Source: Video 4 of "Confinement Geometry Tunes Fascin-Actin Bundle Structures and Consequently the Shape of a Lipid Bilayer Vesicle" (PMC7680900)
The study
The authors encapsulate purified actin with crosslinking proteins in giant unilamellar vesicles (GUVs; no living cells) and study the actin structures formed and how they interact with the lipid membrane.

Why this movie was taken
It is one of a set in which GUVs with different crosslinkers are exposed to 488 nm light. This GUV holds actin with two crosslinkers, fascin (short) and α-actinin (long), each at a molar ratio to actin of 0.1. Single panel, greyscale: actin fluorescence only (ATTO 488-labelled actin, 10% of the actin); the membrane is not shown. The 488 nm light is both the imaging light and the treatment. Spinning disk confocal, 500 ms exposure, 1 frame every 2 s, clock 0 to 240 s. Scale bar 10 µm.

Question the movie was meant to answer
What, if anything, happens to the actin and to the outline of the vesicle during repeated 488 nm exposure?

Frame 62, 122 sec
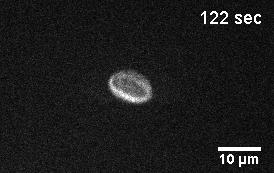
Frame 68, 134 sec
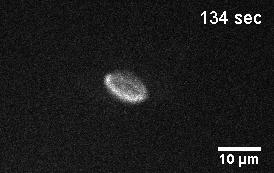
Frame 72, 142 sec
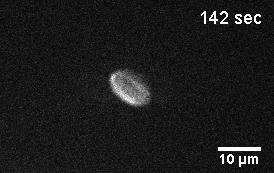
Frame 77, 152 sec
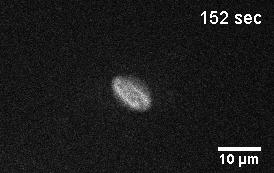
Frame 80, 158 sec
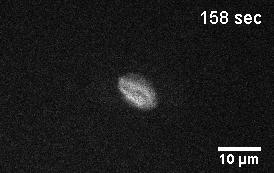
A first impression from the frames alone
The ring may be a belt-like bundle that rolls edge-on, so ring loss, narrowing and the axial line could be one geometric event. The frames show the far-flank strand detaching from the dim outer edge (frames 48, 62, 72-80). The lumen then shrinks to a slit between that strand and the dense flank (frame 80). By frames 83-96 a single, nearly straight line runs almost pole to pole, with dim actin on both sides and an outline of only about 6.2-6.7 µm. The notes treat this mainly as bundles dispersing, or as the dense flank rolling. A hoop-like bundle that stretches the vesicle in its own plane (about 11 by 7.5 µm) and leaves it flatter across that plane (about 6.3 µm) would give the same sequence: two arms converge and merge into one line as the belt turns edge-on. The narrowing with inner strands at frames 15-20, which reversed, would be a partial roll. This is inference. It matters because much of the apparent movement of actin into the lumen could then be projection through a thick optical section, not disassembly. Two points count against it: the edge-on view would have to last about 75 s while the vesicle keeps turning, and a central section should cut an edge-on hoop only near its poles.

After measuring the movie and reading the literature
Rolling actin hoop can mimic bundle breakdown
In one lipid vesicle under blue light, a ring of actin closes into a central line in a way that may largely be the ring turning onto its edge, though real merging or loosening of the actin could not be ruled out.

The vesicle starts as an oval with a bright actin rim, denser on one flank. The first reader saw the rim close into a line and proposed a hoop turning edge-on. The test that would decide, a z-stack with a membrane dye, does not exist for this movie, and the forward model did not decide either.

The observation holds in this one vesicle. Between frames 58 and 80 the far arm moves inward by about 1.9 µm without fading and the dense arm by 0.6 µm. Their separation falls from 5.2 to 2.7 µm, reopening slightly at frames 72-73. From frame 83 a line runs along the long axis with dim actin on both sides.

The best support for geometry is one earlier event. At frames 15-20 the outline narrows from 7.94 to 7.09 µm at unchanged length, the arms approach and the signal drops 16%; all then recovers. Light-driven relaxation should not reverse, and simple defocus should shrink both axes. The later narrowing also starts at constant length. In-plane turning gives D of about 0.002 rad²/s, so staying near edge-on for 75 s is plausible, while rolling 60° in 44 s is a large excursion (inference).

Several results go against a pure roll. A centred edge-on hoop should be brightest at its ends, but the line is brightest in its middle. Late frames fit a rod as well as a hoop (R2 0.980 and 0.982). The fitted angle stalls at 39-40° between frames 70-73 and 76-79, and the fitted diffuse share rises from 0.66 to 0.75-0.85. The dim flanks are weak evidence, because in Video 2 full dissolution raises the low-intensity level only a little as well. The length falls from 11.3 to 9.3 µm, probably real rounding, perhaps partly tipping.

The closed-hoop change repeats in 0 of 5 other movies. Two vesicles in Video 5 change between arc and straight line, judged by eye.

One related point is firmer. The caption says bundles disassemble in 4 min. Here intensity variation is still 0.28-0.33 at the end, against 0.12 in Video 2 and 0.11 in the lower vesicle of Video 5, and a bar is visible at 240 s, also in Supplementary Figure 3c.

The paper prints these frames as disassembly and does not discuss rotation. Peripheral rings in small vesicles and light-induced shape loss are known. What is left is a caution about single-plane imaging of a known structure. I put roll as the main cause at about 0.55, and a real merger into an axial bundle at 0.25.

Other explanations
1. Detachment and merging of peripheral bundles into a real axial bundle, about 0.25. For: centre-bright line, unequal arms, rod fit as good, midplane merging reported in the paper. Against: reopening at 72-73; the reversed episode.
2. Mainly disassembly into diffuse actin, as captioned, about 0.13 as cause of ring-to-line. For: diffuse share and 25th percentile rise; real rounding; Videos 2 and 5 dissolve. Against: CV in the vesicle is still 0.28-0.33 at frames 118-121, while it falls from 0.61 to 0.12 in Video 2 and from 0.33 to 0.11 in the lower GUV of Video 5; a bar remains at 240 s.
3. Focus drift onto one flank, about 0.07. For: centre-bright line, small signal loss. Against: width falls at constant length, both arms seen converging. Defocus may accompany roll.
4. Long axis tipping out of plane at the end, mimicking part of the rounding (frames 113-121). Not excluded; does not compete with 1-3.

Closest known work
PMC8478941 (opened by keyword passages; same laboratory), nearest: α-actinin-bundled actin merges into single rings near the midplane of 7-12 µm GUVs; with fascin, rings and asters occasionally deform GUVs. Same: hoop and size class. Differs: z-stacks, no roll under light in the passages read.
PMC8050101 (opened by keyword passages): encapsulated bundles set vesicle shape; photodamage depolymerises actin and shapes relax, often to oblate. Same: light and shape loss. Differs: no edge-on hoop reading of ring-to-line in the passages read.
PMC7680900 (opened, source): as above.
PMC11607352 (not opened, search result only): actomyosin rings positioned in GUVs.
Left as new: only the reading of this one published time-lapse, that its ring-to-line change may be largely projection, and that a bar survives at 240 s.

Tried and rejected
Frozen-hoop forward model: late prediction end-bright, unlike the data. Second fit used a hard-edged ellipse that froze at its starting axes; its shares were discarded and redone with a smooth edge, where several parameters still sit at bounds. Flank level as proof of no dispersal: dropped as weak after comparison with Video 2. Upper GUV of Video 5: mask merges neighbours, not used. Bleaching as main cause: total falls about 12% and the earlier dip recovers. Volume comparison: threshold-dependent, not used. Three searches on edge-on views, filament loops and photo-severing gave nothing closer.

